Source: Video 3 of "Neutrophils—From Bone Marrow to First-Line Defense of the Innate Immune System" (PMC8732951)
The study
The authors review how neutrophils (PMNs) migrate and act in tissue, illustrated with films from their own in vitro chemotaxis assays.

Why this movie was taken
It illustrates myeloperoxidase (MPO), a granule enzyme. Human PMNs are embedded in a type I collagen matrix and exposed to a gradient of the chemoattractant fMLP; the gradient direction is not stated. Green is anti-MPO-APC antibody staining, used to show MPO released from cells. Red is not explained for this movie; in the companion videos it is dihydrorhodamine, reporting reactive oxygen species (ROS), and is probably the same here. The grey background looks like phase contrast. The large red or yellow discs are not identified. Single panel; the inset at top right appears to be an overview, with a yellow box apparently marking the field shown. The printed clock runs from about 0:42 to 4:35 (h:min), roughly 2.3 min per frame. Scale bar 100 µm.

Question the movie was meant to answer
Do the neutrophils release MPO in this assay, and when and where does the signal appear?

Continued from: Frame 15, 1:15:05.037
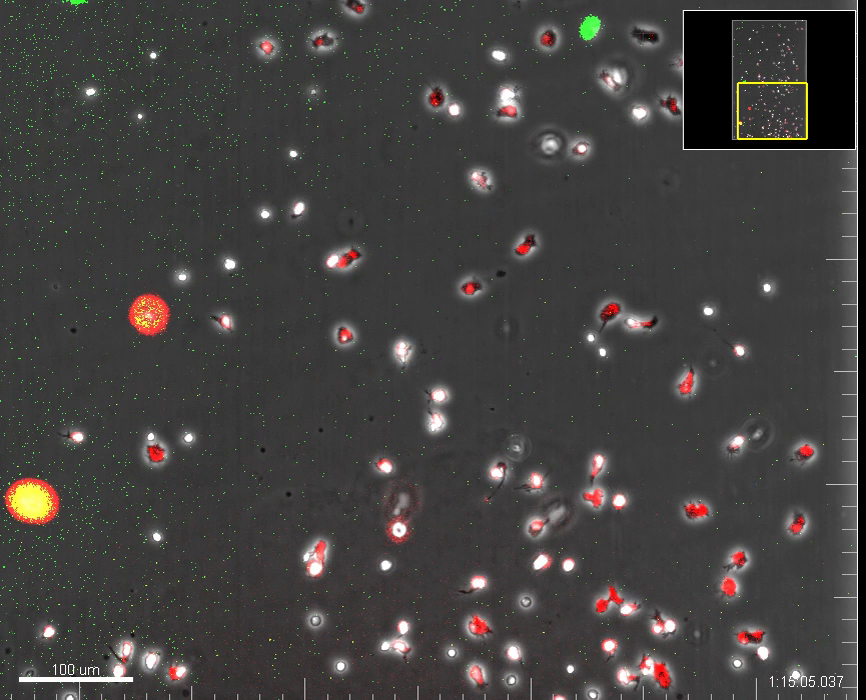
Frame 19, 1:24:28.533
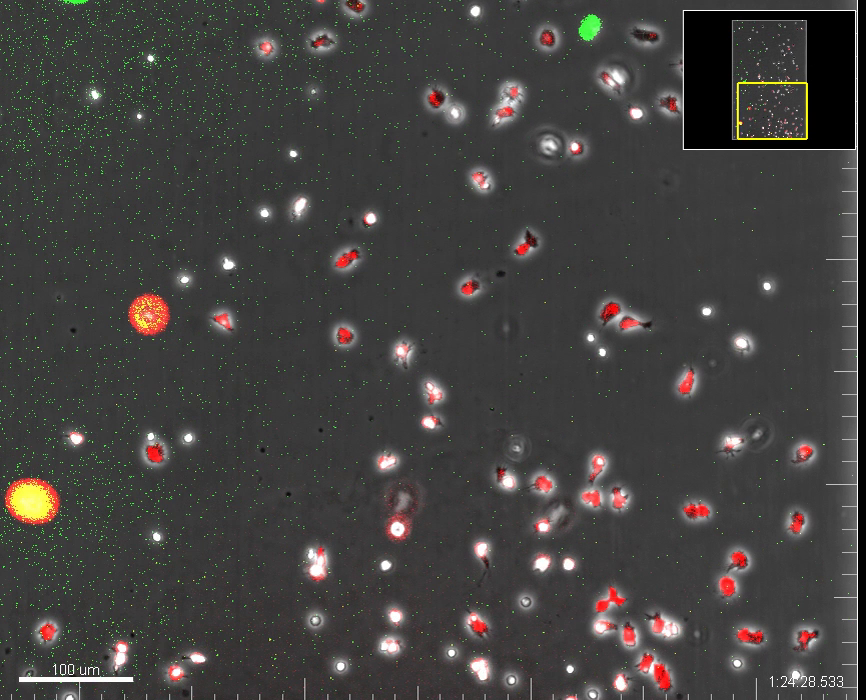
Many of the neutrophils are now spreading in place more than travelling, while a minority still crawl. Steps over 5 µm fall from about three in ten during the first quarter hour to about one in eight, and several formerly rounded cells have joined the flattened, oxidant-positive ones on the crowded side. Adhesion, sustained receptor stimulation or partial fMLP desensitisation could cause this. Arrest comes with a real rise in probable oxidant signal: cells that were already flat and phase-dark before this interval keep gaining probe, so unmasking is not the whole explanation. In the same assay elsewhere, ROS signal peaks as neutrophils stop migrating (PMC7448108). By contrast, a bright cell leaves its flattened partner above centre and moves about 50 µm away, covering its last 16 µm in 2.3 minutes.

The tethered cell pulls in its long tail early, then extends a new dark process on another side without much travel. Its rear was therefore releasable, and release alone did not restore sustained migration. The lower tailed cell turns and advances roughly 28 µm, its tail swinging in behind.

The matrix anti-MPO haze thickens from the sparse edge without outlining neutrophils, again together with the smaller disc and the labelled body, which favours background over local secretion.

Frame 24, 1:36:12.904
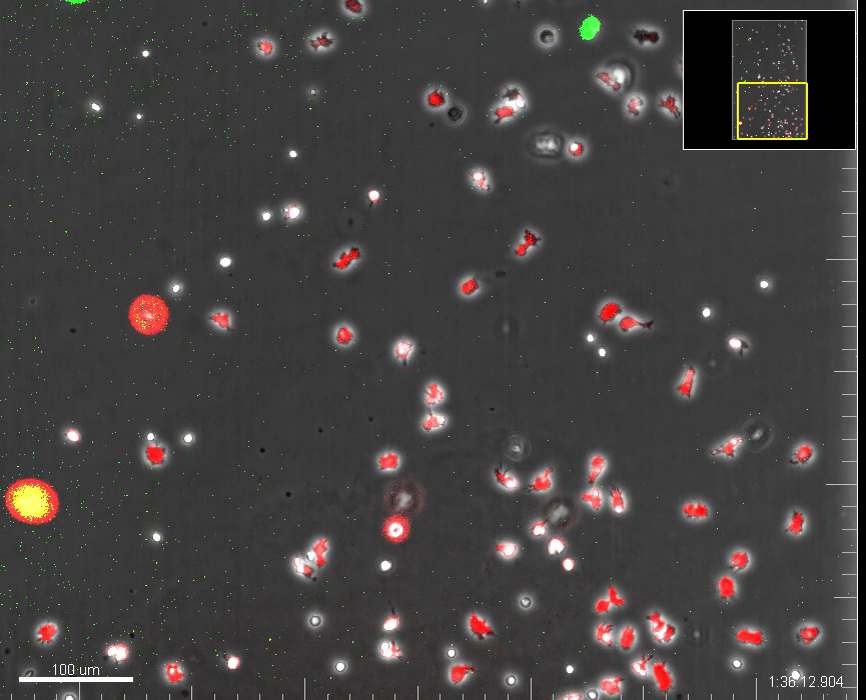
Most neutrophils are now spread and nearly stationary, their probable oxidant signal is the strongest so far, and two are losing membrane integrity. The area carrying probe is now more than twice that at 0:42, and the individual cells are brighter too, as expected if oxidised probe builds up in arrested cells. Near the anti-MPO-positive body, an oxidant-positive cell abruptly loses its probe signal and becomes a grey-centred ring. Below it, a bright cell beside a flattened partner dims, then turns dark. The companion film of this field separates the two. Its DNA dye lights the second cell strongly within a few minutes of darkening, so that cell's membrane has certainly failed; the first has lost its probe but does not yet take the dye, so its death is less certain. Neither gains anti-MPO, so the enzyme may remain in granules, or antibody has not reached it.

Elsewhere, rounded cells flatten and reveal oxidant signal, including the stacked pair near the centre. The lower tailed cell advances about 20 µm, nearly stops in the last step and spreads, probably through stronger adhesion.

The matrix anti-MPO haze fades steadily, in parallel with the smaller disc and the labelled body. Progressive antibody penetration should not reverse, so fluctuating background is likelier, though transient soluble MPO cannot be excluded.

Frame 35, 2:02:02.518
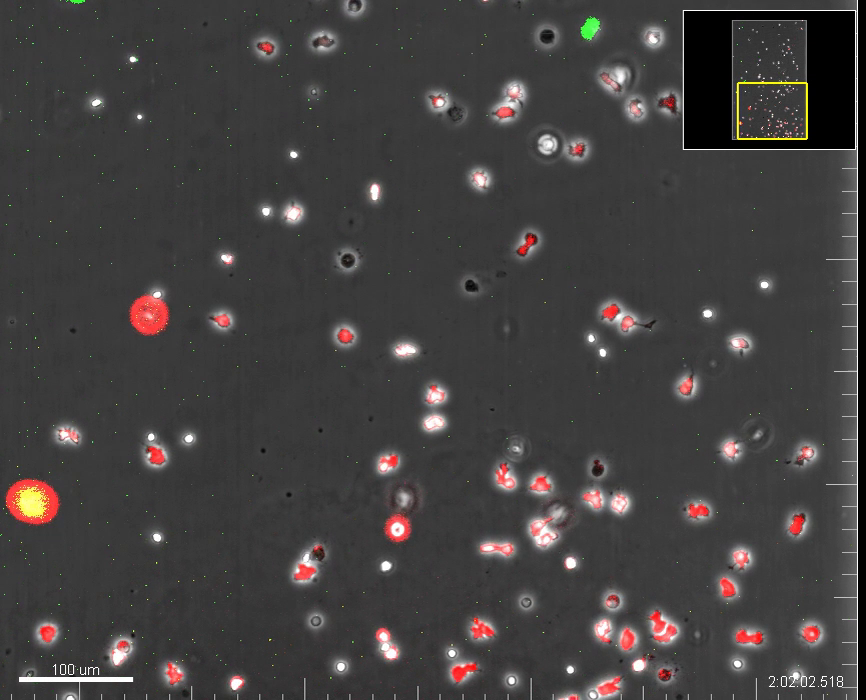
The neutrophils are now dying one by one, most probably by lysis. Spread, oxidant-positive cells above centre, at the edge of the central cluster and in a pair lower left first round up and pale, then turn dark within roughly 5–10 minutes. They lose most or all of their probe signal, sometimes keeping a remnant. The earlier grey-centred ring has also darkened, so ring and dark body look like successive stages of one process.

Abrupt loss in single cells while neighbours stay bright fits membrane failure with leakage of oxidised probe. It is not the only route, however: a few cells above centre have begun to dim gradually without changing shape, by efflux, bleaching or slower oxidation.

The order spread, round up, rupture is the one described for NETosis in PMA-stimulated human neutrophils, where swelling chromatin bursts the cell (PMC6138659). In the companion film of this field, the DNA-dye signal of the cell that died first fills its outline but throws out no web, so NETosis with chromatin held in the corpse and simple lysis both remain open. None of these cells gains anti-MPO, through retention in granules, rapid dilution or poor antibody access.

Survivors mostly reshape in place: one stretches below the cluster, while bright cells gather beside the blurred body. The matrix haze fades to a low plateau despite these deaths, further against local MPO release.

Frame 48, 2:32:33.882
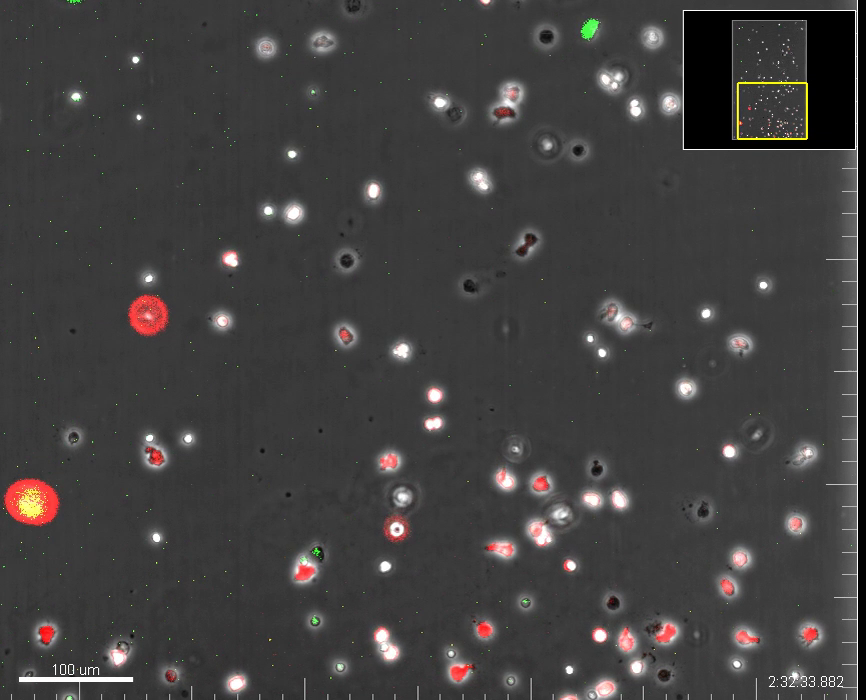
One dead neutrophil now exposes MPO, the first convincing new signal on a cell seen to die. In the lower-left pair, the darkened member had already lost most of its probable oxidant signal; anti-MPO appears on it about 14 minutes into this interval and strengthens, while its bright partner keeps the probe. This order fits membrane failure first, then antibody reaching MPO that stays bound to granule or nuclear remnants.

Several small round bodies near the lower edge also become anti-MPO-positive from about 2:16 onward. They have never crawled or carried much probe signal; they lose their phase brightness first, then gain label about 10–20 minutes later. They may be unactivated neutrophils, other leukocytes or old debris, so they cannot be counted as lysed crawling neutrophils.

Death alone is not sufficient, because older dark bodies above centre stay unlabelled. One of them, the early ring, takes up the DNA dye in the companion film from about 2:18, so its nucleus is reachable by a small dye while MPO stays undetected. Lost MPO or poor access for the larger antibody could explain that. One more cell, right of the cluster, rounds, pales and turns dark without anti-MPO so far.

Most survivors barely travel, and many round up, which masks probe. Several flat cells above centre and at upper left, however, lose half or more of their signal without changing shape, so oxidised probe is also leaving, or bleaching in, cells that look intact.

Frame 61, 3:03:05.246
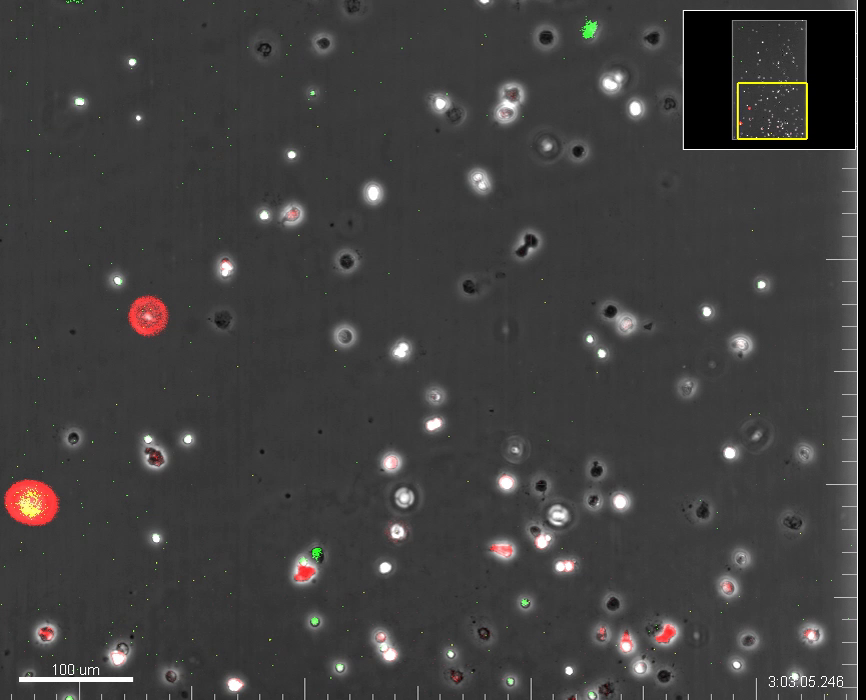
The neutrophils' deaths now spread through the crowded area, and most corpses still expose no detectable MPO. In the central cluster, a flattened, oxidant-positive cell rounds, pales and turns dark within about 15 minutes, losing its probe signal, and its neighbour darkens even earlier. Other cells, such as the one further right that paled by 2:49, stay as ghost-like rings for at least 14 minutes, so membrane failure and final collapse may be separate steps.

In the companion film of the upper field, three cells that darken at about 2:35–2:38 take up the DNA dye by about 2:40, and one that darkened near 2:21 does so only by about 2:52. Darkening therefore does mark death with exposed DNA, after a variable delay, yet these DNA-positive corpses carry no anti-MPO here.

Anti-MPO strengthens on the lower-left corpse and the small pale bodies near the lower edge, where a few more become positive. Corpses that admit a small dye but show no antibody may have lost their MPO or may still exclude a large protein; this movie cannot separate the two.

Several small, compact, phase-bright bodies also gain faint anti-MPO. One shifts about 28 µm toward the sparse side while nearby corpses stay put, so it may be alive and carrying surface-bound MPO. This qualifies my earlier reading that exposure comes from lysis alone.

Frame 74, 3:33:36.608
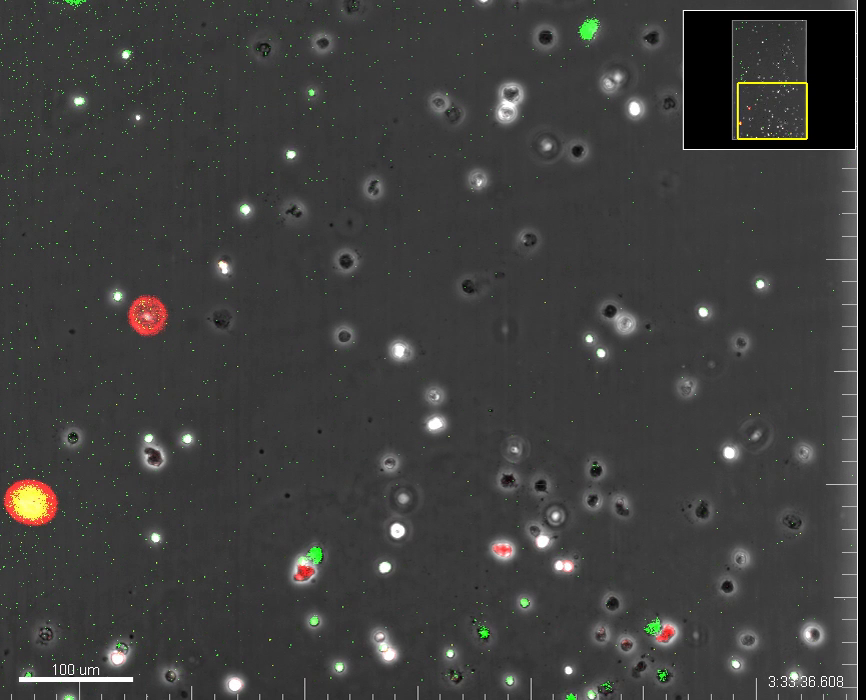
Anti-MPO now shows on more dead neutrophils, but much of this gain is probably optical, while more cells die. Near the lower edge, several already dark corpses become clearly positive at about 3:17–3:24. Over the same minutes the matrix haze, the larger disc, the old labelled body and nearly every small labelled body brighten too, several of them about twofold. A disc cannot release MPO in step with corpses, so a shared rise in background or sensitivity probably lifted label that was already there into view; one of these corpses carried faint specks before the rise began. The place is more informative than the time: under the same rise, most corpses in the centre and above it stay unlabelled. In the companion film, further corpses above centre take the DNA dye in this interval, again without appreciable anti-MPO.

Lysis continues: an oxidant-positive cell left of centre rounds up and loses its probe by 3:12, then darkens by 3:24. Near the central cluster, another becomes intensely probe-positive as it shrinks, then loses that signal within five minutes; this may be unmasking or a brief terminal rise. A dark, two-lobed cell rounds and pales before darkening again, so phase-dark alone does not mean dead.

Two compact anti-MPO-positive bodies creep about 20 µm in different directions while nearby corpses stay put. One of them, like two others in the upper field, excludes the DNA dye in the companion film, which favours intact cells with antibody at their surface.

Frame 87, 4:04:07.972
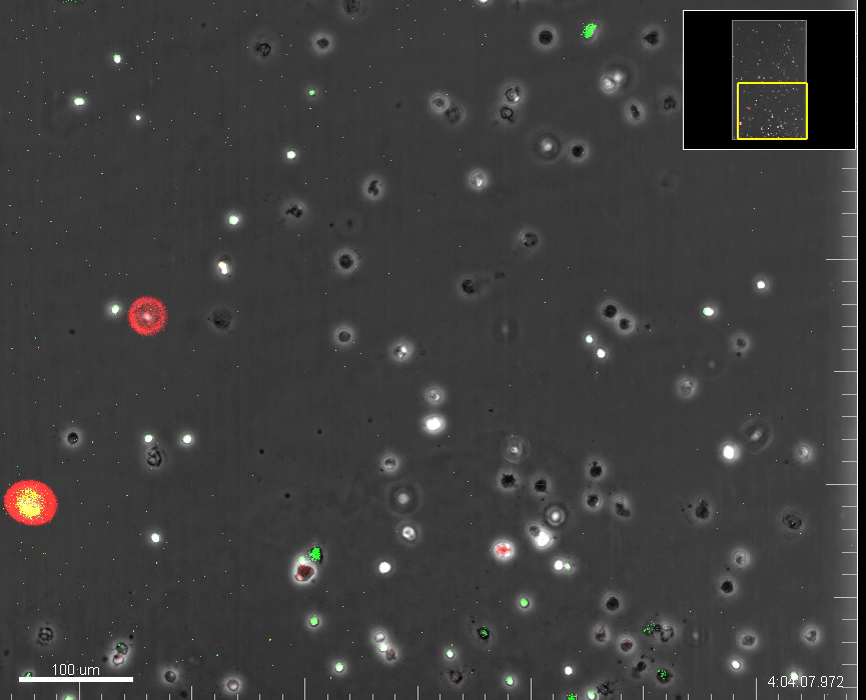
The neutrophils keep lysing, and anti-MPO on most corpses fades, while one shrunken remnant newly gains it. A rounded cell above centre pales by about 3:40, a pale ring on the right turns dark by 3:43, and the dark cell near the larger disc rounds by 3:50 before becoming a grainy dark remnant. Near the lower edge, one cell briefly shows strong probable oxidant signal at 3:50, then loses most of it within one 2.3-minute step. This repeats the earlier pattern of unmasking or a short terminal rise before leakage.

The two long-lived oxidant-positive cells beside labelled corpses take different courses. The one at lower right fades and pales for half an hour, then loses its remaining probe and darkens between 4:01 and 4:04, as expected when a swelling cell finally ruptures. The one at lower left has lost more than half of its probe signal and is still not dark.

Anti-MPO on the lower-right corpse breaks into sparse specks, and nearby corpses dim alongside the larger disc and the old body, so falling background explains much of this, with MPO detachment or degradation also possible. Against that trend, one of two touching cells in the cluster loses its probe and shrinks at about 3:47, then gains anti-MPO from 3:59. Its gain is a better candidate for real local exposure than the earlier shared brightening.

Several compact anti-MPO-positive bodies still creep roughly 10–15 µm in different directions, so surface-bound MPO on surviving cells remains plausible.

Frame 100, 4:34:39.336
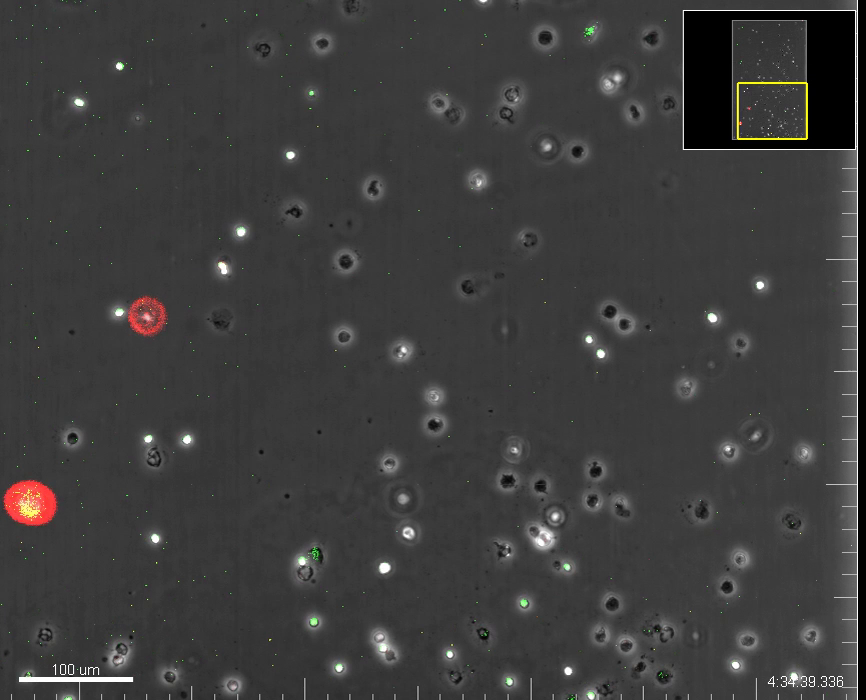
The remaining neutrophils keep lysing abruptly, and most newly dead cells expose no detectable MPO. An oxidant-positive cell near the central cluster fades and pales, then becomes a ragged, dark, probe-negative remnant between 4:11 and 4:13. A bright cell in the centre stays unchanged until 4:25, then darkens by 4:30, as expected if its membrane fails and dense cytosol leaks out. The long-lived partner of the lower-left corpse behaves differently: its probe drains away gradually, is almost gone by 4:15, and only between 4:20 and 4:22 does the paling body collapse. Probe loss therefore can precede rupture by many minutes and is not by itself a sign of lysis.

Anti-MPO thins on the lower-left corpse and nearly disappears from some at lower right. The original labelled body dims too, and its DNA-dye signal has almost vanished in the companion film, so its contents are being lost or digested, or both labels bleach. The shrunken remnant in the cluster goes the other way: its anti-MPO strengthens to the end, and the cell touching it darkens at about 4:27.

Several compact anti-MPO-positive bodies keep their label, and one creeps about 13 µm. Surface-bound MPO fits, though nonspecific antibody binding is possible. Overall, MPO appears late, mainly on some corpses and these bodies; the earlier crawling and probable ROS production brought no convincing release.

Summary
Neutrophils in collagen crawl by extending a front and releasing a rear, probably through actin protrusion and myosin contraction. From 0:42 to about 1:15 many crawled at up to roughly 9–13 µm/min, with brief contacts and some tethered tails. Steps looked directionless, but 31 of 43 tracks with net displacement over 15 µm ended nearer the crowded side.

By 1:24 many had stopped and spread. Probable dihydrorhodamine signal rose with this arrest, partly unmasked by flattening but also in cells already flat, and peaked at about 1:36–1:48. From about 1:36 cells rounded, paled and turned dark one by one, losing probe abruptly; others dimmed gradually first. In the companion film of the upper part of this field, dark bodies take up what is probably DAPI, within minutes or after up to 40 minutes, so DNA is exposed. At 4:34 most formerly oxidant-positive cells were dark or pale remnants.

Anti-MPO marked one DNA-positive body from the start, a corpse and several small round bodies from about 2:16, and further lower-edge corpses from about 3:05–3:24.

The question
The movie answers this partly. MPO becomes detectable late and locally, but release by living neutrophils is not shown. Crawling, probe-positive cells at 0:42–1:08 carry no clear anti-MPO. At 2:16 it appears on a corpse after probe loss, favouring exposure by lysis. The matrix signal of 1:08–1:36 and the general brightening at 3:17–3:40 are shared by a fixed disc and the old labelled body, so they are probably background; the apparent wave of corpse labelling at 3:17 cannot be timed from them. A shrunken remnant gains anti-MPO from 3:59 as most others dim. Most corpses stay unlabelled. The order fits this laboratory's assay in type I collagen, where ROS peaked at 148 ± 32 min, MPO reached half-maximum at 204 ± 77 min and NETosis at 252 ± 59 min from gel contact (PMC8589351). Soluble MPO could be diluted and missed, and antibody access and specificity are unknown.

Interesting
1. The neutrophils stop, spread, accumulate oxidised probe, then round up and rupture. That order resembles NETosis (PMC6138659), but the DNA signal stays within the corpses with no web. I am confident of the sequence, not of the cause: phototoxicity or probe toxicity could contribute. Compare oxidase inhibition, no fMLP and reduced illumination, and stain citrullinated histone.

2. DNA-positive corpses in the upper field show almost no anti-MPO, while labelled corpses lie mainly along the lower, crowded edge. A small dye may enter where an antibody cannot, MPO may wash out of some cells, or staining may vary across the gel. Confidence is good for the mismatch, low for the mechanism. Fix and permeabilise the gel afterwards, then stain MPO, DNA and elastase, with an isotype control.

3. Small, compact, probe-poor bodies outlast most oxidant-positive cells, and many gain anti-MPO. Three checked in the companion film exclude the DNA dye, and one of these creeps, so at least some may be intact cells with label at the surface. Others at the lower edge lose phase brightness before labelling. They could be less activated neutrophils or contaminating leukocytes that bind MPO or antibody. I am fairly sure they persist, unsure of their identity. Test with CD66b and lymphocyte markers, an isotype control and added purified MPO.

